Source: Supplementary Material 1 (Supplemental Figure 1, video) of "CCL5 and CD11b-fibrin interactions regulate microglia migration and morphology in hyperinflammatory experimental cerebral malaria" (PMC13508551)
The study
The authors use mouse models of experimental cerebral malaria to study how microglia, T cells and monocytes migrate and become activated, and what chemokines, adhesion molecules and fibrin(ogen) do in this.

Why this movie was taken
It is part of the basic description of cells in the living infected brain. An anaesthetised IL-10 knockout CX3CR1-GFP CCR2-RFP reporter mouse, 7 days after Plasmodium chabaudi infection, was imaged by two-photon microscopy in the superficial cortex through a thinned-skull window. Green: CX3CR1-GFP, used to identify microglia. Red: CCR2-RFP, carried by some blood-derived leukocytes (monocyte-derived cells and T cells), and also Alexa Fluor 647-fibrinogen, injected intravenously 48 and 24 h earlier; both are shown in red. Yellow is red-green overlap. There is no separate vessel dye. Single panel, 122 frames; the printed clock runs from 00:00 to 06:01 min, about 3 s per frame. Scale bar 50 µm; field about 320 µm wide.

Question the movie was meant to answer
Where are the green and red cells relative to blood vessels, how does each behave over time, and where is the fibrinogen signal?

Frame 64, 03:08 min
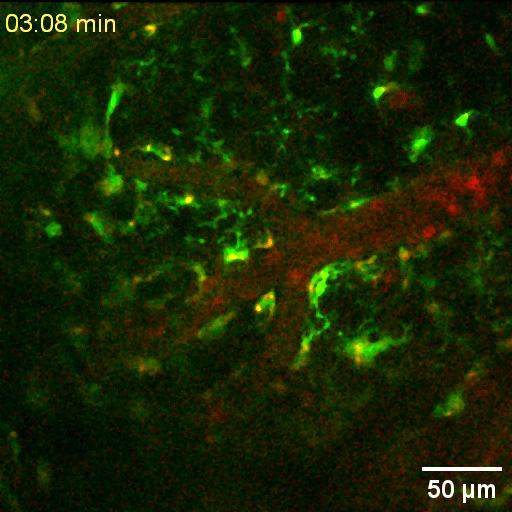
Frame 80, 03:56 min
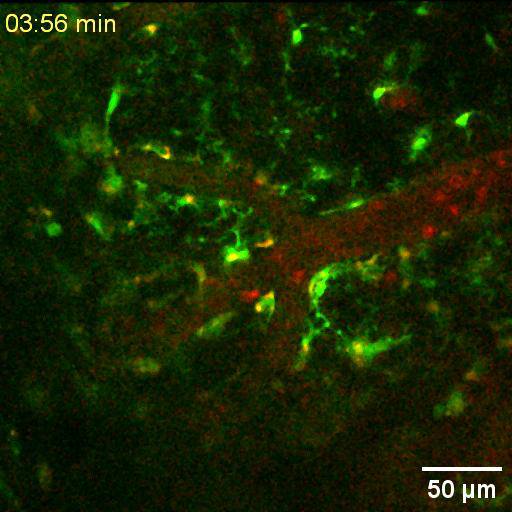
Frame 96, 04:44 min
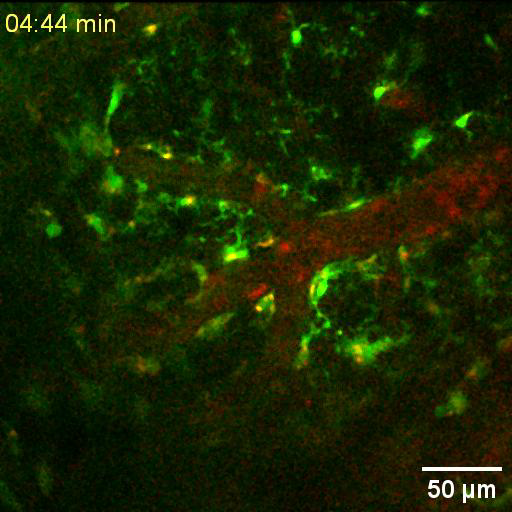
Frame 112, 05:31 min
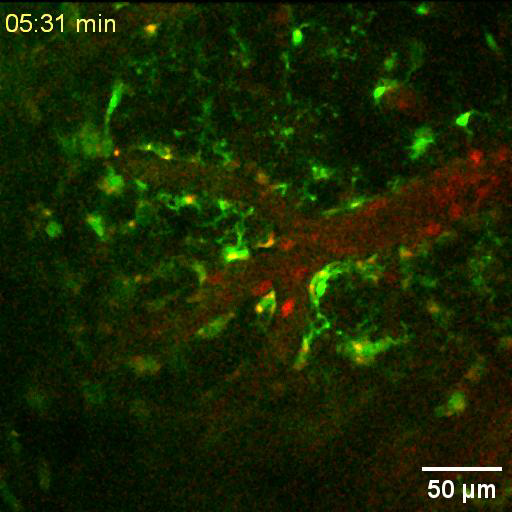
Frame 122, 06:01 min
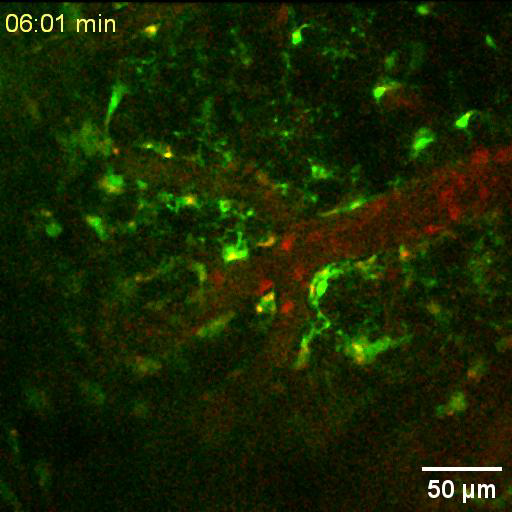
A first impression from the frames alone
CCR2-RFP-type cells end up on both sides of the double-signal CX3CR1-GFP cell in the vessel fork. Seen: a CCR2-RFP-type cell brightens and creeps along the branch on one side of this cell from about 03:35. A second cell enters the branch on the other side at 05:04, stops by 05:10 and stays to the end. The wedge cell does not move. Inference: a perivascular macrophage or microglia loaded with fibrin(ogen) may mark or condition a docking site, for example through local chemokine or endothelial activation. Forks also create low or disturbed shear, which could retain cells with no signal from the wedge cell. Two cells are too few to separate these explanations.

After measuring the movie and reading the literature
Two immune cells flank a vessel-fork cell once
In a malaria-inflamed mouse brain two bright red blood-borne cells come to lie on either side of one green-and-yellow cell in a vessel fork, but only one of the two stops there and the other creeps past, and one example cannot show whether the fork cell, the fork itself or chance is responsible.

Whether the cell in the fork holds leukocytes could not be tested: that needs many forks with and without such a cell, depth stacks, flow measurement and depletion. What follows is one pair in one field.

The pair is real. The image is steady and the green cell with yellow clumps does not move. A red cell appears on its left from about frame 55-66 and creeps at about 4 µm/min towards the main vessel to the end. A brighter, green-negative cell enters the right branch at frame 103, jumps about 14 µm in one frame and stays within a pixel for the last 50 s. Both end 4-7 µm from the fork cell in projection. Only 1 of the 2 arrests.

Is the pairing unusual? Counting every slow red blob it is not: about 19-27% of wall points have two as close. Counting bright cells only it is: 1.4-2.4% at threshold 30, and 2 of 4 bright wall cells in most of the vessel lie beside this cell at the end, against 0.44 expected. This speaks against chance, but the site was chosen because of the pair. Across the movie, cells are near it in 11 of 101 cell-windows (11.1 expected), or 8 of 42 (4.6) for the brightest, with the same few cells counted repeatedly. Near double-signal objects in general there is no excess: 42 against 47.7, 33 against 31.2, 20 against 19.8. Early on, two other red cells lay in the right branch and later moved or dimmed, so the place does see lingering cells, but not lasting ones.

Supplement 2 is the same fork cell for 11.6 min (r=0.956), at an unknown time. Cells creep by on its left, more slowly than here, and no cell takes the right-hand position; one bright object stops 23 µm away.

I favour coincidence of a crawler and one adherent cell (about 60%), then junction flow (about 22%), a signal from the cell (about 10%) and different depth (about 8%). These weights are judgement.

The paper reports adherent and rolling cells, hotspots and fibrinogen-containing microglia, not this pair. Its Fig. 1 was not available; Supplemental Figs 3-5 do not show this imaging. Arrest of CD8 T cells near perivascular macrophages in cerebral malaria is already in print (review). What remains new, a role for fibrin(ogen) load, is untested here.

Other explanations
1. Fork geometry, low or disturbed shear (about 22%). For: A, B, the two early right-branch cells and a red cell that stays at (297,277) px for all 122 frames are all around this junction; a simulation paper finds tumour cells adhering more at bifurcations. Against: the two other junction corners checked have one slow cell each within 25 px; flow unmeasured.
2. The double-signal cell marks or conditions a docking site (about 10%). For: B's abrupt stop; the bright-cell excess near this one cell; CD8 T cells reported to arrest near perivascular macrophages in P. berghei disease (review). Against: A moves on; no excess near double-signal objects generally; no cell at B's position in supplement 2. A signal from the cell was not tested.
3. Different depth, so that the closeness is projection only (about 8% as the main explanation). No z-stack supplied; B's fading fits a depth change or bleaching.
4. Drift, splice or noise: excluded.

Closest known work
Nearest opened: PMC11072469 (review, passages). Same: leukocytes arrest at vessel hotspots next to or near perivascular macrophages in experimental cerebral malaria (PbA, CD8 T cells; cites Qin 2021). Differs: here P. chabaudi/IL-10 KO, CCR2-RFP-type cells, a fibrin(ogen)-loaded cell, a fork. Qin 2021 itself (PMC8026332) could not be opened.
Same model: PMC10636186 (opened): vessel-associated microglia, fibrinogen, rolling and adherent CCR2-RFP cells in postcapillary venules; no arrest map around such cells in the parts read.
PMC4102563 (passages): monocytes crawl along flow in PbA vessels flanked by perivascular myeloid cells.
PMC4643016 (passages): long T-cell contacts with CX3CR1+ APCs; APC depletion does not prevent ECM.
PMC11473146 (passages): Ly6C monocytes cross near retinal perivascular macrophages. PMC13700212 (passages): review, depletion results conflict. PMC7928530 (passages): bifurcation adhesion of tumour cells, simulated. PMC4256476 (passages).
Left as new: only the possible role of fibrin(ogen) load or of this cell at a fork, untested here.

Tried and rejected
My first version called such pairs common (about a quarter of wall points). That held only when dim blobs counted; with bright cells it is 1.4-8.6% by threshold and region, so the claim was withdrawn. It also omitted the earlier cells in the right branch and the first-window enrichment. Aligning supplement 2 in time gave no clear lag. Frame-by-frame linking also tracked green objects and the scale bar, hence 12-frame averages with lumen mask. Whether the wedge cell's red is fibrin(ogen) cannot be tested from a merged channel. Supplement 2 may have a dimmer red display; its left crawler was detected (70-91 against about 43-60), so a B-like cell should have shown.

